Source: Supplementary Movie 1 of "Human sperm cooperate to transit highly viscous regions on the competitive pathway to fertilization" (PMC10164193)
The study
The authors use a microfluidic channel to bring raw human semen, a low-viscosity fluid, into contact with a more viscous medium, imitating viscosity contrasts in the female reproductive tract. They film how sperm swim after crossing into the viscous medium and test how viscosity, DNA integrity, membrane state and male source relate to their behaviour.

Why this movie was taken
It is part of the basic description of sperm behaviour in viscous medium. Live human sperm are in a 65 cP medium (polyvinylpyrrolidone dissolved in PureSperm medium). The channel is 100 µm high; the assay was incubated at 37 °C for 20 min and then imaged on an EVOS microscope at 20× magnification. This is a single grayscale transmitted-light view, with no fluorescent marker visible or stated. Whether the sample is frozen-thawed donor or fresh patient semen is not stated for this movie. Playback is at 2× speed; frame interval, clock and scale bar are not given.

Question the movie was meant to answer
How do individual human sperm move in a high-viscosity medium, and what, if anything, happens when they come near one another?

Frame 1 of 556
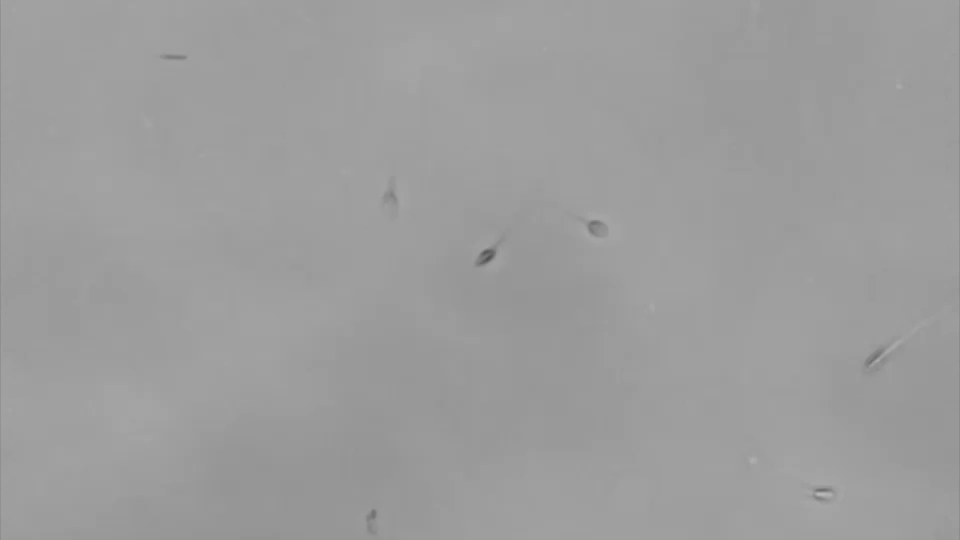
Human sperm swim here as separate cells, each a flattened head carrying condensed DNA and the acrosome, joined through a mitochondria-packed midpiece to a single flagellum. Dynein motors slide the axoneme's microtubule doublets against one another, burning ATP, and this sliding bends the tail into waves that push on the fluid. At this scale viscous drag dominates and inertia is negligible, so a sperm advances only while its tail beats. In other studies, high viscosity shrinks the beat toward the distal tail and flattens it, slowing or straightening the path. The 65 cP polymer medium imposes such a load, and the test is whether sperm still progress alone or influence neighbours through flow, contact or adhesion.

At this moment the cells are sparse and mostly many head lengths apart, with heads pointing in different directions, so no shared heading is evident. Some heads present their broad oval face and others a thin edge, showing that the cells lie at different roll angles; faint or blurred ones probably sit at other depths of the channel. The two central sperm have tails trailing toward a common point while their heads diverge. Their tails may be close or simply overlap in projection, and one frame cannot show attachment or who is motile.

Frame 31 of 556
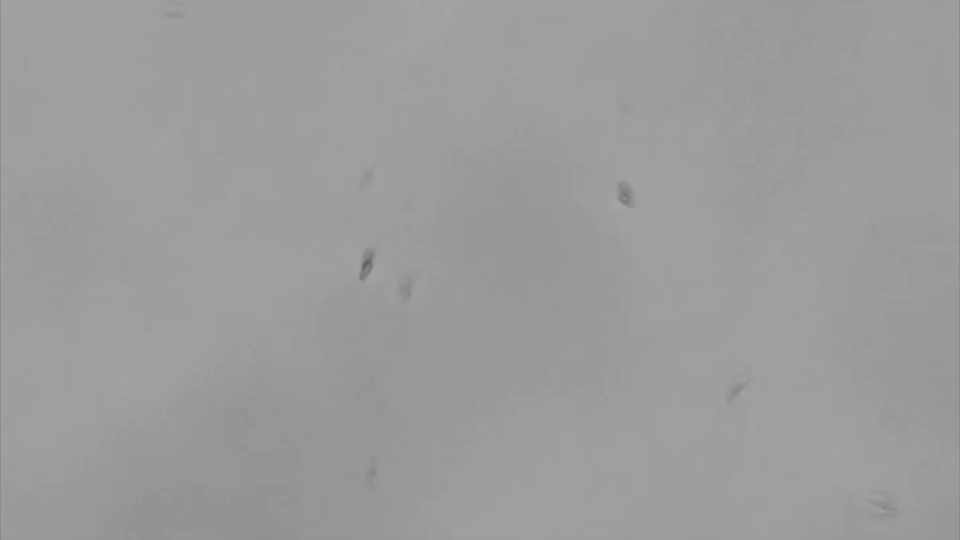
Several sperm are pushing themselves forward through the viscous medium as individuals, and two have come close. The left sperm and its central neighbour each advance head-first by about five head lengths, closing to about two head lengths apart. The left cell's heading swings from nearly straight ahead toward that of its neighbour, so they end roughly parallel. This could reflect flow generated by their tails, or simply two curved tracks meeting; no contact is visible.

The two central sperm whose tails seemed to meet earlier now move apart, arguing against a lasting attachment. The right-hand one moves much more slowly, at under a third of the rate, while the sperm near the right edge travels fastest, so motility differs between cells under the same load. Near it, another cell swings its heading through about a right angle and back, so not every path is straight. Heads alternate between broad and narrow views, indicating that they roll, so 65 cP has not abolished rolling. Two other objects stay put: one is probably an immotile sperm, the other is rod-like and may be debris. The final shared displacement, theirs included, is a field shift rather than swimming.

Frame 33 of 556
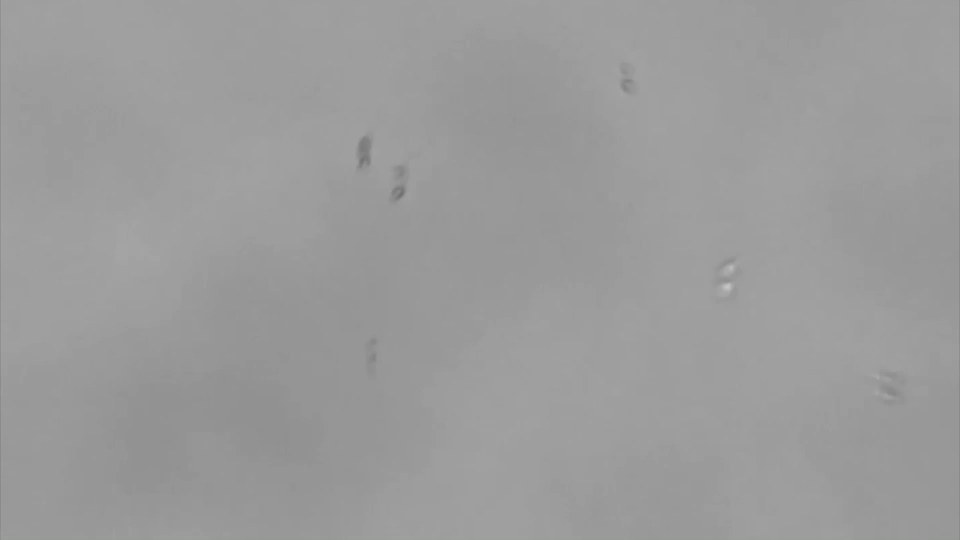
The sperm make little visible progress of their own over these two frames. Nearly the whole population is carried in one direction by about the same amount, including the cell that earlier seemed immotile. Flagella beating independently on differently oriented cells could not produce this uniform motion. The background shading appears to move too, which favours a repositioned view over flow in the channel. The paired heads are blended successive positions, not sperm newly joined.

With that shift set aside, the left sperm and its close neighbour remain about two head lengths apart, centre to centre, on gently converging headings. The neighbour may have edged slightly ahead, but the change is near the limit set by the blending. Their proximity has lasted without visible head contact, so nothing here yet shows adhesion or distinguishes hydrodynamic coupling from two similar paths. The head of one sperm toward the right turns from dark to bright, which fits continued rolling, although a focus change during the shift could do the same.

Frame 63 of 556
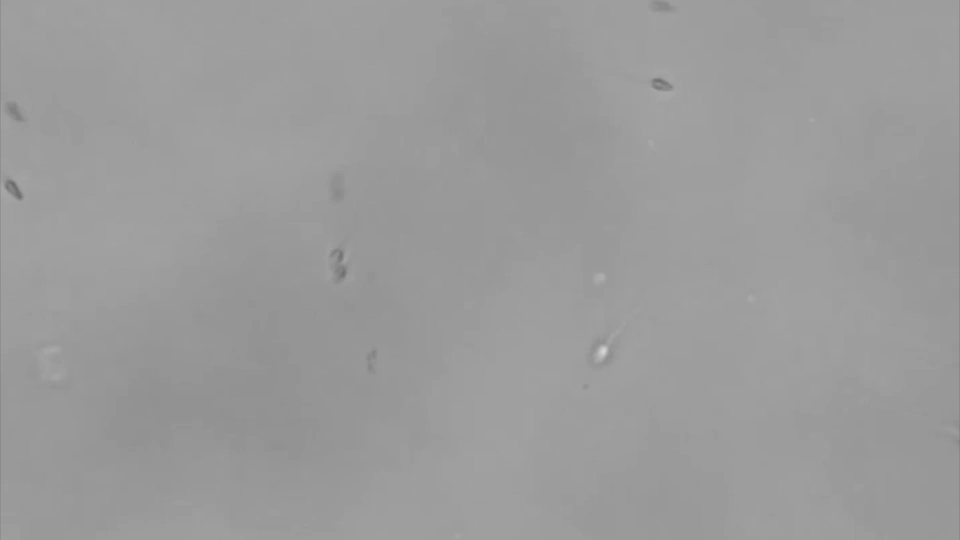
The two neighbouring sperm have met and now travel as a pair, the first sign here that nearby cells stay together in viscous medium. Their converging paths bring the heads into apparent contact at an angle, with tails splayed in a V. They then advance about three head lengths, the former right-hand cell leading and the other just behind, while their headings become more alike. Both heads keep changing between dark and pale faces, so each probably still rolls and the bond, if any, is loose.

The immotile cell nearby stays put, so the pair is driven by its own flagella rather than carried by flow. Tail-generated flow may have drawn the heads together, and weak membrane adhesion may hold them. Overlap at different depths is less likely given the sustained shared travel, but not excluded. A solitary sperm to their right swims somewhat faster over this interval, so pairing shows no obvious speed advantage yet. The faint duplicates at the end are another field shift, not new partners.

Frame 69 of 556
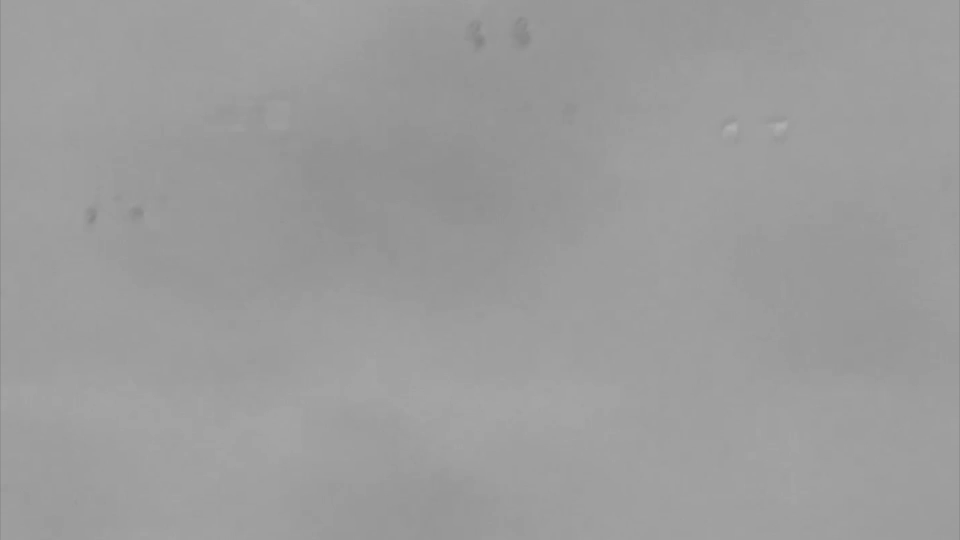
The two paired sperm stay together: the two-lobed outline of their adjoining heads persists while the whole field jumps. The pair, the bright solitary sperm and the faint immotile cell are all displaced together by many head lengths, first one way and then sideways and partly back. No flagellum could drive that, and such reversals suit a moved stage or view better than steady flow. The doubled cells are blended positions, not new pairs.

Measured against the immotile cell, the pair and the solitary sperm each advance by roughly one head length or less in the direction they were heading, the solitary cell perhaps slightly more. The blur is too strong to say whether two joined tails push faster or slower than one. Staying together is expected of either weak head adhesion or flow coupling. The tails are not resolved here, so beat synchrony cannot be judged. The dark sperm now ahead of the pair and to one side has simply come into view.

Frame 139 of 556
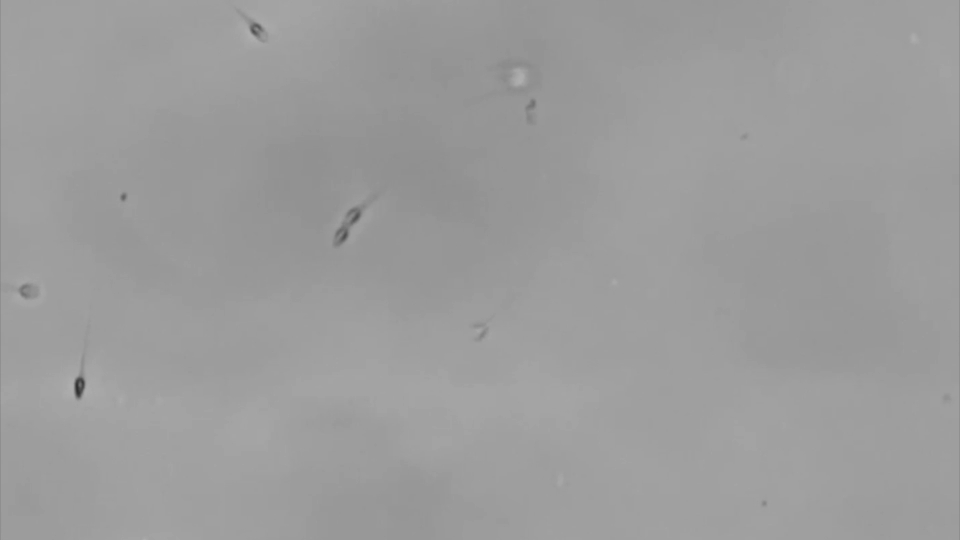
The two sperm work their way from an angled contact into a lasting, aligned tandem. At first the heads lie side by side, one dark while the other is pale, so each still rolls on its own, and which head is in front changes. The heads then slide across and overlap almost completely before settling one behind the other, with the follower's head tip at the leader's neck and the tails seen as one trailing strand. Only after that do both heads pale and darken together, suggesting that alignment is what couples their rolling. Contact that survives such sliding fits weak adhesion, flow coupling between nearby tails, or both.

The pair travels between ten and eleven head lengths while the immotile cell stays put, so its own flagella drive the shared motion. The solitary sperm to its right covers roughly 40% more distance, but the pair outpaces the lone sperm to its left. Pairing therefore gives no clear speed gain here.

A defocused sperm, probably at another depth, passes close behind the pair in projection and swims on without joining. Two more motile sperm enter, both still separate.

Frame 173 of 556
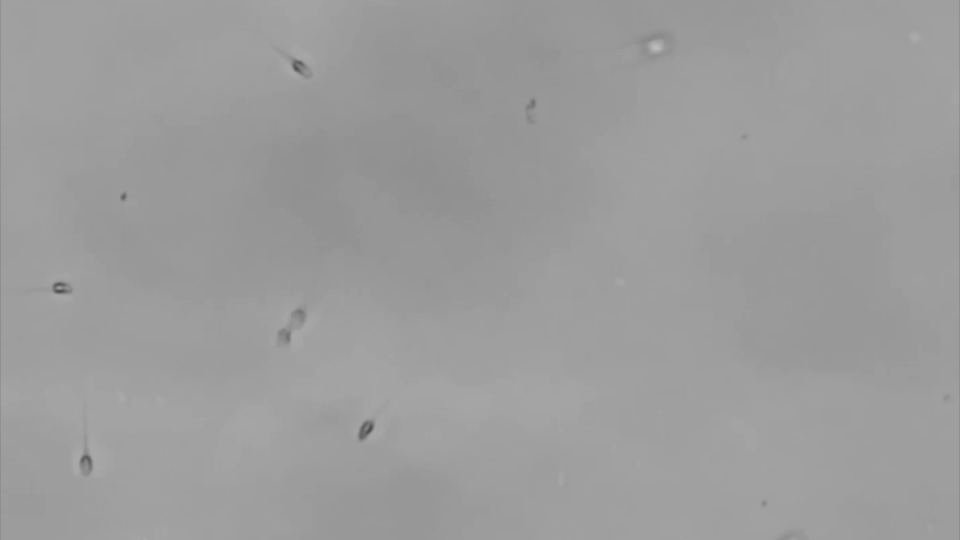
The two sperm stay joined and swim as one unit, which supports a physical or strong flow-based coupling over two tracks that merely coincide. They advance about five to six head lengths while head spacing and stagger barely change, the follower's head still at the leader's neck. Both heads turn dark and pale nearly together, while the solitary sperm to their right changes on a different rhythm, so the pair probably rolls in phase. A weak membrane bond at the head-neck contact could transmit this turning, as could flow between tails lying side by side. The tails appear as one strand, so beat synchrony remains unproven.

The solitary sperm still covers roughly 30% more distance, whereas three other lone cells travel less than the pair, so intrinsic motility differences could hide any benefit of pairing. Its path converges with the pair's, narrowing their separation by about a quarter, but it remains several head lengths away. The immotile cell stays put, ruling out bulk drift. The defocused sperm continues away alone.

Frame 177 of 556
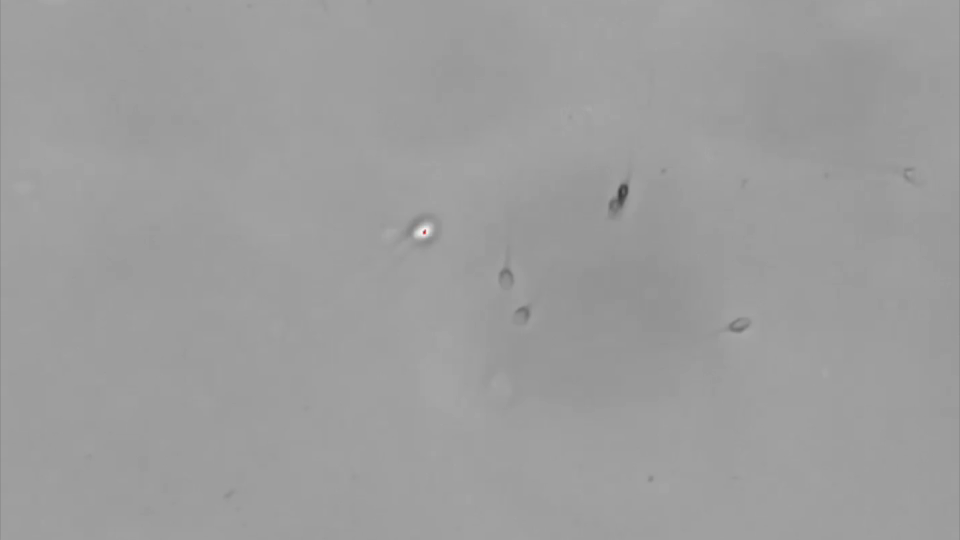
The original pair is still joined when the recording leaves it. After the field shift is set aside using the immotile cell, the pair and the solitary sperm to its right each advance only about half a head length, which adds nothing new about their relative speed.

The view then jumps to a different arrangement of sperm that no single field shift can explain. It is probably a new field or a later time, so cell identities cannot be carried across and the change is not rapid swimming.

Here too, two sperm lie in overlapping tandem and point the same way. If they are new cells, pairing is not a one-off. The leader's head is pale and the follower's dark, so roll may not always be locked in phase. Beside them, two sperm about one head length apart point along converging paths. They are candidates for pairing, but one view cannot show motility or attachment. Other cells remain alone, including a bright defocused one probably at another depth.

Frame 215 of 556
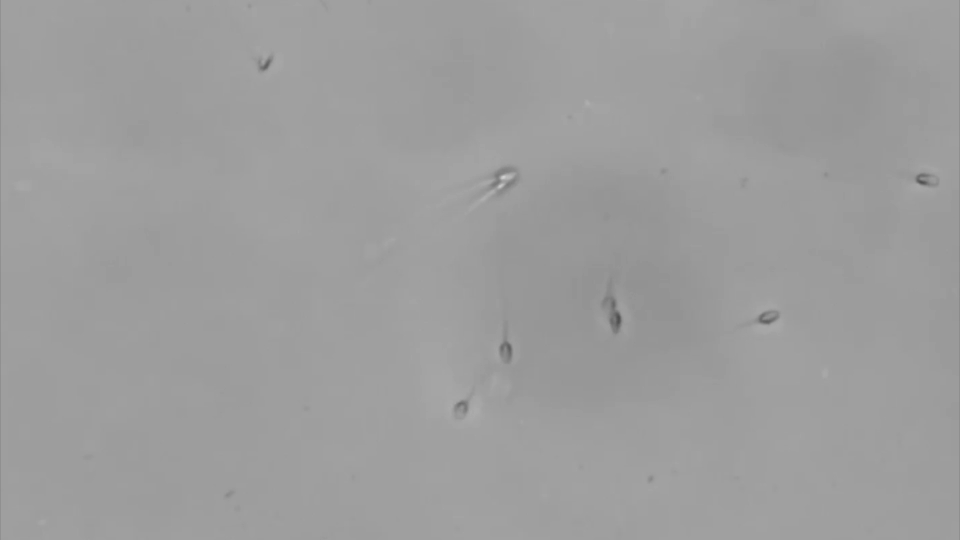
The sperm pair swims on as a unit while nearby specks stay put, so its own flagella drive it. It advances between five and six head lengths with the heads still overlapping in tandem. Both heads darken together, and the leading head lies on one side of its partner in one dark phase and on the opposite side in the next. That alternation is what two stacked heads would show when turned half a revolution, so the pair probably rolls as one body. Loose head-neck adhesion, or flow between close tails, would allow it.

The two candidate partners do not pair. The faster one crosses ahead of its neighbour, its head clear by about a head length, and its midpiece or tail passes right at the tip of the neighbour's head, touching or nearly so in projection. It still leaves at an angle, nearly doubling their separation. Closeness, even head to tail, is therefore not enough; crossing angle, speed mismatch and which surfaces meet probably matter. That lone sperm matches the pair's distance while two others travel less, so pairing still shows no clear speed gain.

The bright defocused object, earlier called a lone sperm, resolves into what appear to be two heads with two nearly parallel tails as it advances, probably a second pair nearing the focal plane.

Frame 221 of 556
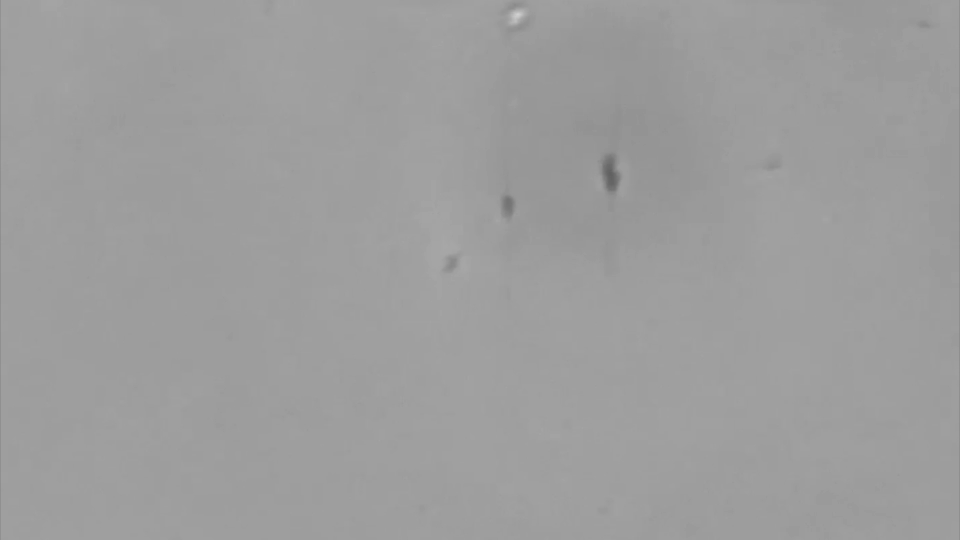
The sperm pair holds together while the view is repositioned. Every cell, whatever its heading, is carried the same way by about six or seven head lengths, far more than flagella could achieve this quickly. The doubled cells midway are blended positions, not new pairs.

The small differences left over are probably swimming. The downward-pointing pair and the two lone sperm beside it are carried slightly less than the rest, and the bright probable pair slightly more, each as its own heading predicts. The tandem pair gains somewhat under a head length, about as far as either of its lone neighbours within the blur, so no speed benefit can be read from it.

The pair's heads keep their overlapping two-lobed outline and stagger, consistent with the coupling already seen. Both heads end dark, but blur accompanies that change, so it does not establish shared rolling. The tails of the bright pair fade from view, so its attachment remains unproven.

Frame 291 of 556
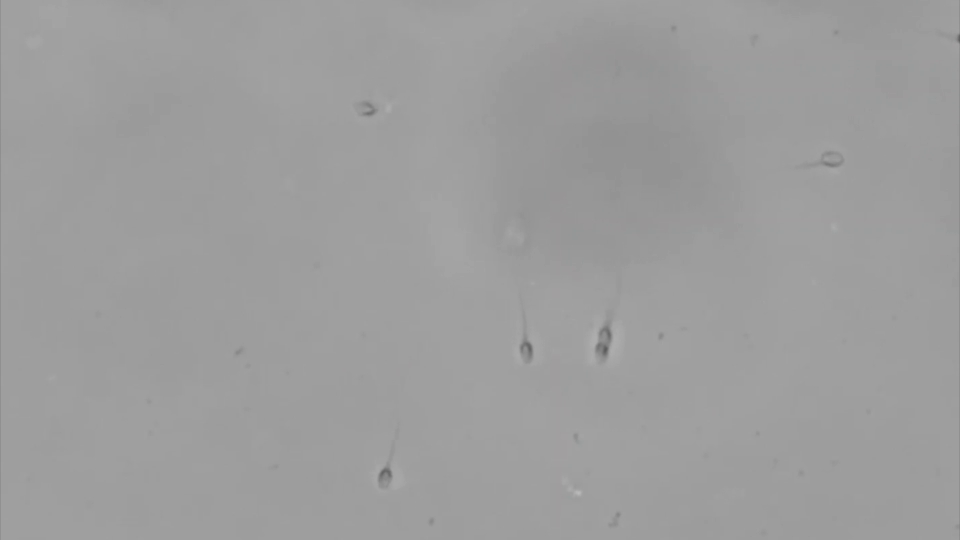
The coupled sperm keep swimming as one unit and catch up with a slower solitary neighbour. Measured against stationary debris, the pair advances about six head lengths with its heads still overlapping, while the solitary cell beside it covers about five. The pair draws nearly level, and the gap between their converging paths narrows by roughly a quarter to between three and four head lengths. This could become a third-cell encounter, but there is no contact yet. A faster lone sperm travels about nine head lengths and another only about two, so individual motility still outweighs any visible benefit of pairing.

The heads go dark together twice, with the leading head on one side of its partner the first time and on the other side the next, again as if the pair turns half a revolution as a single body. The rolling then pauses: for roughly the last third of this stretch both heads keep their broad faces in view and only rock from side to side. The solitary neighbour darkens and pales on its own rhythm. In mouse sperm too, rolling can come and go in episodes (PMC4354980); what stops it here is not visible. The tails still appear as one strand, leaving beat synchrony unresolved.

The bright probable pair leaves the field with its attachment unproven, and a new lone sperm enters.

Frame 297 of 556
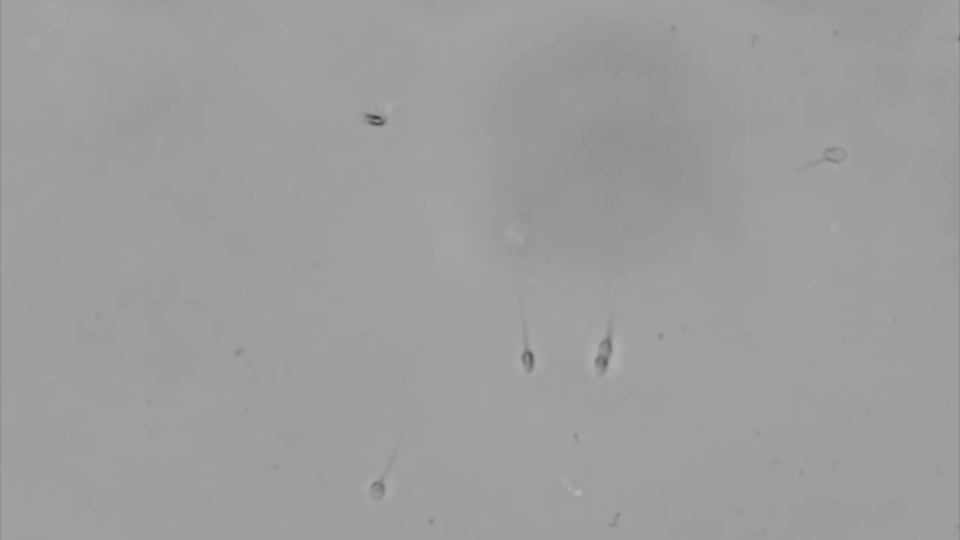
The paired sperm rock together as they swim, which strengthens the case that their heads are mechanically coupled. The line through the two overlapping heads tilts, straightens and tilts again several times within a few frames, and the shared tail strand swings with it. Both heads keep their broad faces in view throughout, so this is probably side-to-side yaw, the heads' recoil against the flagellar beat, while the roll remains paused. It is quicker and smaller than the earlier side-switching, which came with both heads turning dark and so looked like true rolling. Weak head-neck adhesion would transmit the rocking, though flow between close tails could contribute. Sampling may miss parts of the beat, so its rate and tail synchrony remain unknown.

The pair advances just over half a head length, slightly more than its solitary neighbour, whose heading rocks less. Their gap barely narrows, so no third cell has joined. Two other lone sperm move about as far as the pair, again giving no sign of a speed advantage from pairing.

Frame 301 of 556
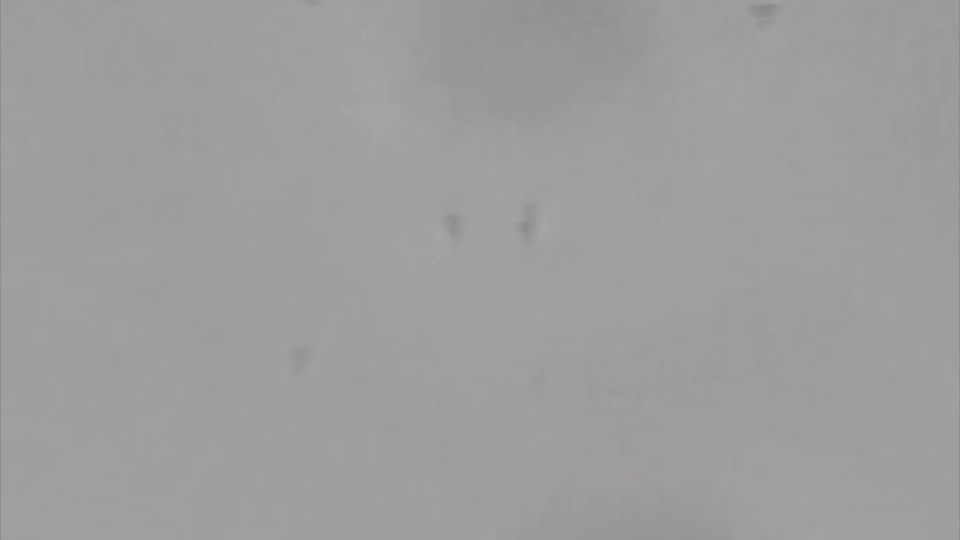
The sperm pair stays together, with no visible separation, turning or capture of a third cell in this short interval. All the sperm, whatever their heading, are carried the same way by several head lengths and blur together while the background shading shifts with them. This is a moved and refocused view, not a burst of swimming or a collective dive in depth.

The pair keeps its elongated, two-part outline, and its gap to the solitary neighbour is unchanged at about three head lengths. The two heads and the neighbour lose sharpness to a similar degree, so they probably swim at similar depths. That weakly favours true head contact over two cells overlapping at different levels, though it cannot separate adhesion from flow coupling. The lone sperm beyond the pair turns from pale to dark, but the focus change could cause this, so it is not evidence of rolling. With the tails lost in the blur, beating cannot be judged.

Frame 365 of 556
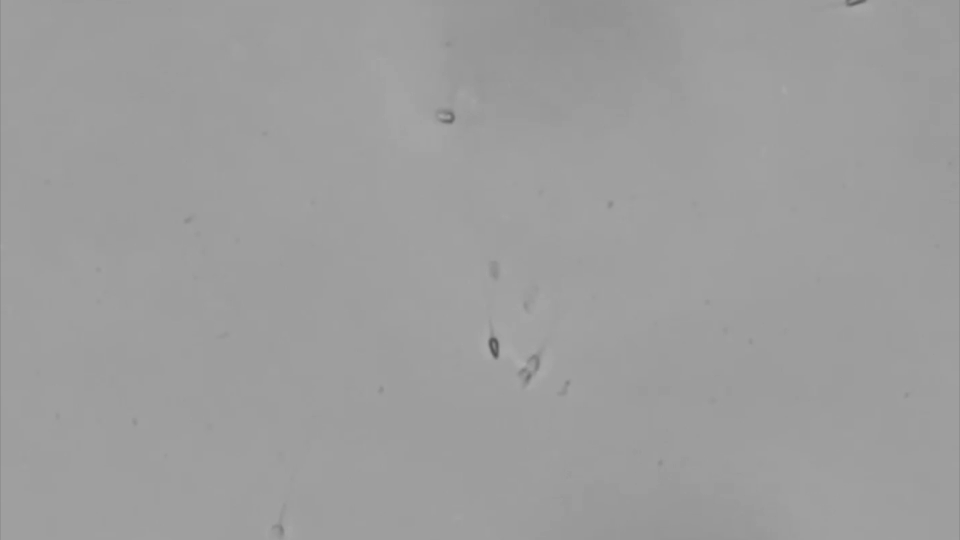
The sperm pair keeps swimming as one unit and now closes on its solitary neighbour. Against stationary specks, the pair advances about six head lengths and the neighbour about five, so the pair moves ahead. Their gap shrinks from over three head lengths to about two, with no contact. The neighbour's path bends slightly toward the pair and, late on, the pair turns across the neighbour's forward path. Attraction by tail-driven flow could do this, but so could two curved tracks, flagellar rocking or deflection by the stationary bright particle the pair is just reaching. The faint copies behind both are blended views from another field shift, not recruits.

The paired heads keep their tandem stagger through this turn, again fitting head-neck adhesion. They show their broad faces all the while, rocking but never darkening together, so the pair advances without rolling. The neighbour darkens twice over the same stretch, so neither the medium nor a focus change explains the pause. Rolling is therefore not needed for propulsion or for staying joined. The lone sperm farther away also alternates between dark and pale. It and a newcomer, whose path curves sideways, outpace the pair, so pairing still shows no general speed advantage.

